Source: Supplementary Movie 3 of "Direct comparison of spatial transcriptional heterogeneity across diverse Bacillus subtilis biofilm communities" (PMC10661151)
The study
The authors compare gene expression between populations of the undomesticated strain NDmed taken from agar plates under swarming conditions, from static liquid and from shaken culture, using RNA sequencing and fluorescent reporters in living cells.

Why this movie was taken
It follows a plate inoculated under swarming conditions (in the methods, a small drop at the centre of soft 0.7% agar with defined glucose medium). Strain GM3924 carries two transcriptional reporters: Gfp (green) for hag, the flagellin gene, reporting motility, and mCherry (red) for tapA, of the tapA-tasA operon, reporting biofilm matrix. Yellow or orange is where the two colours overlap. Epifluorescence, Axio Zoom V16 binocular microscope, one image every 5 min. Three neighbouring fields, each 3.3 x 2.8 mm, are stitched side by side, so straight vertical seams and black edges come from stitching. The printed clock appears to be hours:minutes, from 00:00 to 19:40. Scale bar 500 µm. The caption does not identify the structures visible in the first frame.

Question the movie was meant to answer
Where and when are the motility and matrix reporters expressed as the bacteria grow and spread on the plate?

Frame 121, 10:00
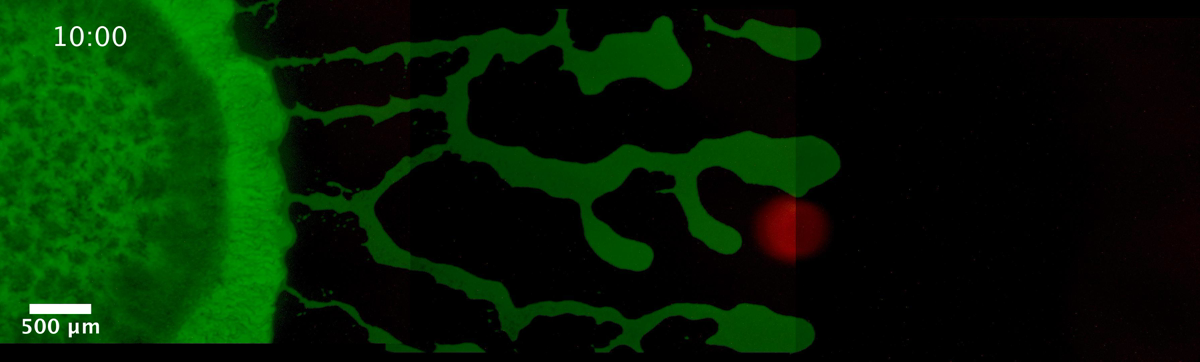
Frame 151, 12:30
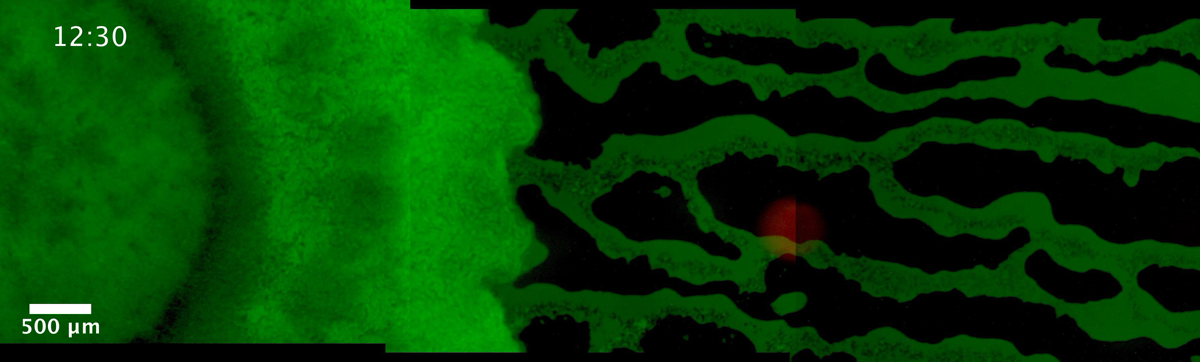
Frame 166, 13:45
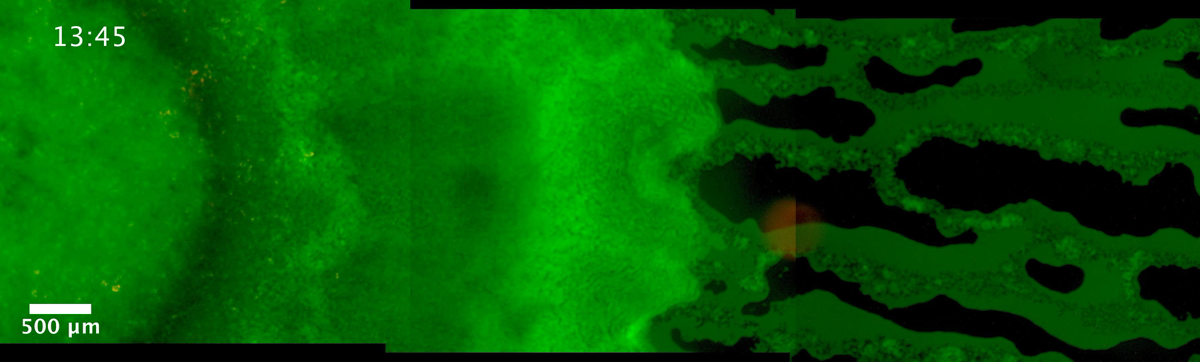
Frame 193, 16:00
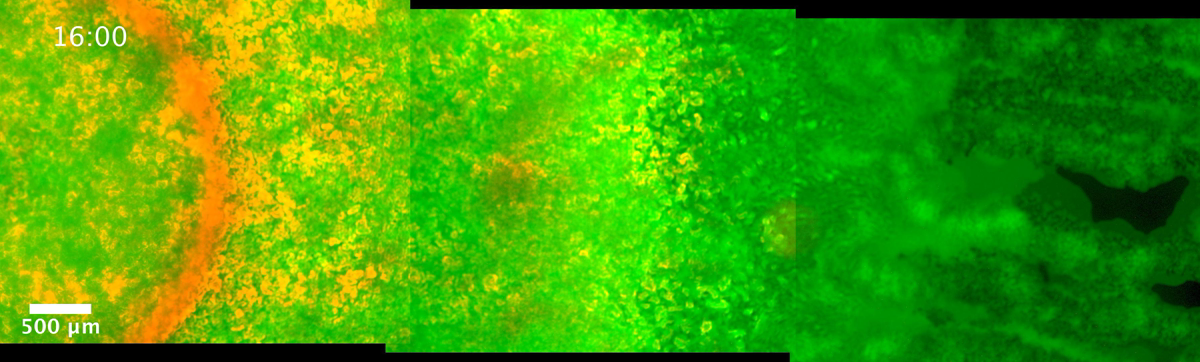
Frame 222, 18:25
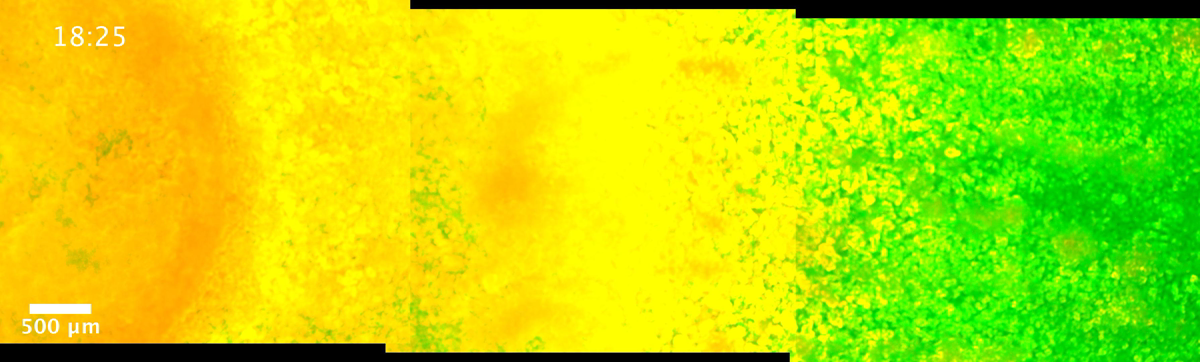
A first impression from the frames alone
A rounded hag-poor patch seems to travel outward behind the dense band, then stops where tapA is starting and stays as a tapA-weighted spot. Seen: in sampled frames a dim rounded patch on the same axis lies progressively farther out from 11:45 to 14:35, about 1.6 mm in just under 3 h (roughly 0.6 mm/h). It then stays put. The first tapA specks lie around it at 14:35, and it remains hag-poor relative to tapA through 19:40. It crosses a stitching seam while moving, so fixed uneven illumination does not explain it easily. Established: TasA fibres can bind cells together. Inference: if this is one material patch, the inner layer flowed as a sheet and lost mobility at about the time the matrix program began. It could equally be a moving trough in layer height with no carried material, and sampled frames cannot prove identity.

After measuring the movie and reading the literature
Inner swarm flows outward, then locks in place
Behind the thin branches of a spreading Bacillus colony, the thick bacterial layer slides outward as one stretching sheet, carrying a dim patch with it, and slows to a halt from the centre outward around the hours when the matrix reporter tapA appears, but which comes first differs between the two plates.

Behind the swarm dendrites the thick layer does not thicken in place. It slides outward as a stretching sheet and then stops. The dim patch is a landmark on that sheet. No causal link with matrix is shown, and the order of halt and tapA differs between the two plates.

The patch, one on one plate, is traceable in every frame from just outside the inoculum rim to its resting place, 2.3 mm in 4 h, across a stitching seam. Kymograph streaks are unbroken, so it is not one spot fading as another appears. Much finer texture moves with it: r=0.97, and four of four tracers end 2-14 px short of it. The patch minimum runs about 10% farther than texture and wobbles at the end, so its outline is partly changing brightness. Movie 2, the same plate in relief contrast, gives the same halt times to half a frame at 13 of 13 positions.

The neighbouring layer moves too, faster with distance, as in a sheet pushed by expansion along its length. In Movie 3 motion ends at frame 164 near the rim and frame 190 at 4.5 mm. On the separate plate of Movie 1, half-speed is lost progressively outward at 14 of 14 radii, although full halt is nearly simultaneous inside 3.5 mm.

In Movie 3 the halt and tapA fronts advance at 2.3 and 2.1 mm/h. With matched criteria tapA is never visible before halt (0 of 25 positions), but the sensitive criterion puts it first at 7 of 27. In Movie 1, red precedes full halt at 14 of 14 radii. Among 207 windows, earlier local halt does not predict earlier tapA (rho 0.03, p=0.36). Neither 'matrix glues the sheet' nor 'halt triggers matrix' is established. The simplest inference is that both accompany ageing from the centre as expansion runs down; nutrients, growth and thickness were not measured.

At the patch, early red is 2.3 times and green 0.84 times neighbours at frame 184. Without a constitutive reporter, its earlier dimness could be thinness.

The source paper mentions outward multilayering and mother-colony tapA; its Fig. 1 and Supplementary Figs 14 and 15 show no flow. Nearest is PMC9486643, restricted radial movement in colony biofilms, with interior arrest in theory. What is added is the measured flow and halt of the film following a dendritic swarm. Eps and tapA-tasA mutants, a constitutive reporter and nutrient replenishment would separate the causes.

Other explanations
1. Matrix stops the sheet. For: fronts travel together in Movie 3; in Movie 1 bleed-corrected red precedes full halt at 14 of 14 radii and half-speed at 10 of 14; mCherry maturation delays red; eps is not reported. Against: in Movie 3 tapA is not visible before halt at any of 25 positions with matched criteria, or in 88% of 207 windows with the sensitive one; slowing to half speed precedes red at the 4 innermost radii of Movie 1; no local association. About 25%.
2. Halt or crowding triggers tapA. For: Movie 3 order. Against: Movie 1 order, no local association. About 8%.
3. Moving trough without carried material. For: patch minimum runs about 10% farther than texture and wobbles at the end. Against: four tracers, two optical modes. About 4%.
4. Drift, stitching or illumination. Against: fixed disc, fixed rim, continuous seam crossing. About 1%.
5. Patch optically thin or absorbing, not hag-poor. For: also dark in relief contrast. Against: red up while green down at the same frames. Before tapA onset this cannot be decided without a constitutive reporter.
6. Movie 1 red is scatter or autofluorescence of the thick layer. For: corrected red rises slowly from about frame 150. Against: it stays near background outside the lawn. Not excluded, so Movie 1 weakens, rather than reverses, the Movie 3 order.

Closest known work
Nearest opened: PMC9486643 (passages). B. subtilis colony biofilms on agar: landmarks move radially, lateral movement becomes restricted as density rises inside the edge, and matrix mutants move less. Same: tissue-like radial motion that becomes restricted. Left as new here: measured flow and halt of the film that follows dendritic swarming, over 5 mm, with tapA timing in the same frames.
PMC6491038 (opened): theory with nutrient-depletion arrest of the biofilm interior and tapA in a peripheral zone. Same: interior expansion ceases. Differs: no measured interior flow in a dendritic swarm.
PMC1501027 (opened): tendrils followed by a pellicle-like film in a hag mutant. Same two stages; no halt or tapA timing in passages read.
PMC5296600 (opened): same dendritic system; multilayering spreads from the base. No multilayer flow in passages read.
PMC10686836 (opened): spatiotemporal swarm transcriptomes, matrix genes and non-motile cells in ageing centre. Differs: single-cell speed, not sheet displacement.
PMC4613199 (opened): fast vortices in swarm fluid (um/s), a different motion.
PMC7963483 (abstract only): kanamycin-induced swarm-to-biofilm transition.

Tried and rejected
Drift, stitching, illumination. Moving trough without material. Local coupling of halt and tapA: null; at 28 px windows and 5 min sampling, halt times vary by only about 1 frame within columns, so the power is limited. Fixed order: 25 of 25 positions in Movie 3 against 0 of 14 radii in Movie 1; Movie 1 velocimetry recovered an imposed shift exactly (0.462 for 0.462 mm/h), but exposure differs between the movies. With the most sensitive speck threshold, tapA already precedes slowing below 1 px/frame at 7 of 27 positions in Movie 3 itself. tapA times near frame 199 beyond x=800 coincide with the red display jump and were not used. PIV in a check was capped at 10 px/frame, so peak outer speeds are lower limits; halt times are unaffected. A check failed on a software argument and was redone in a check.

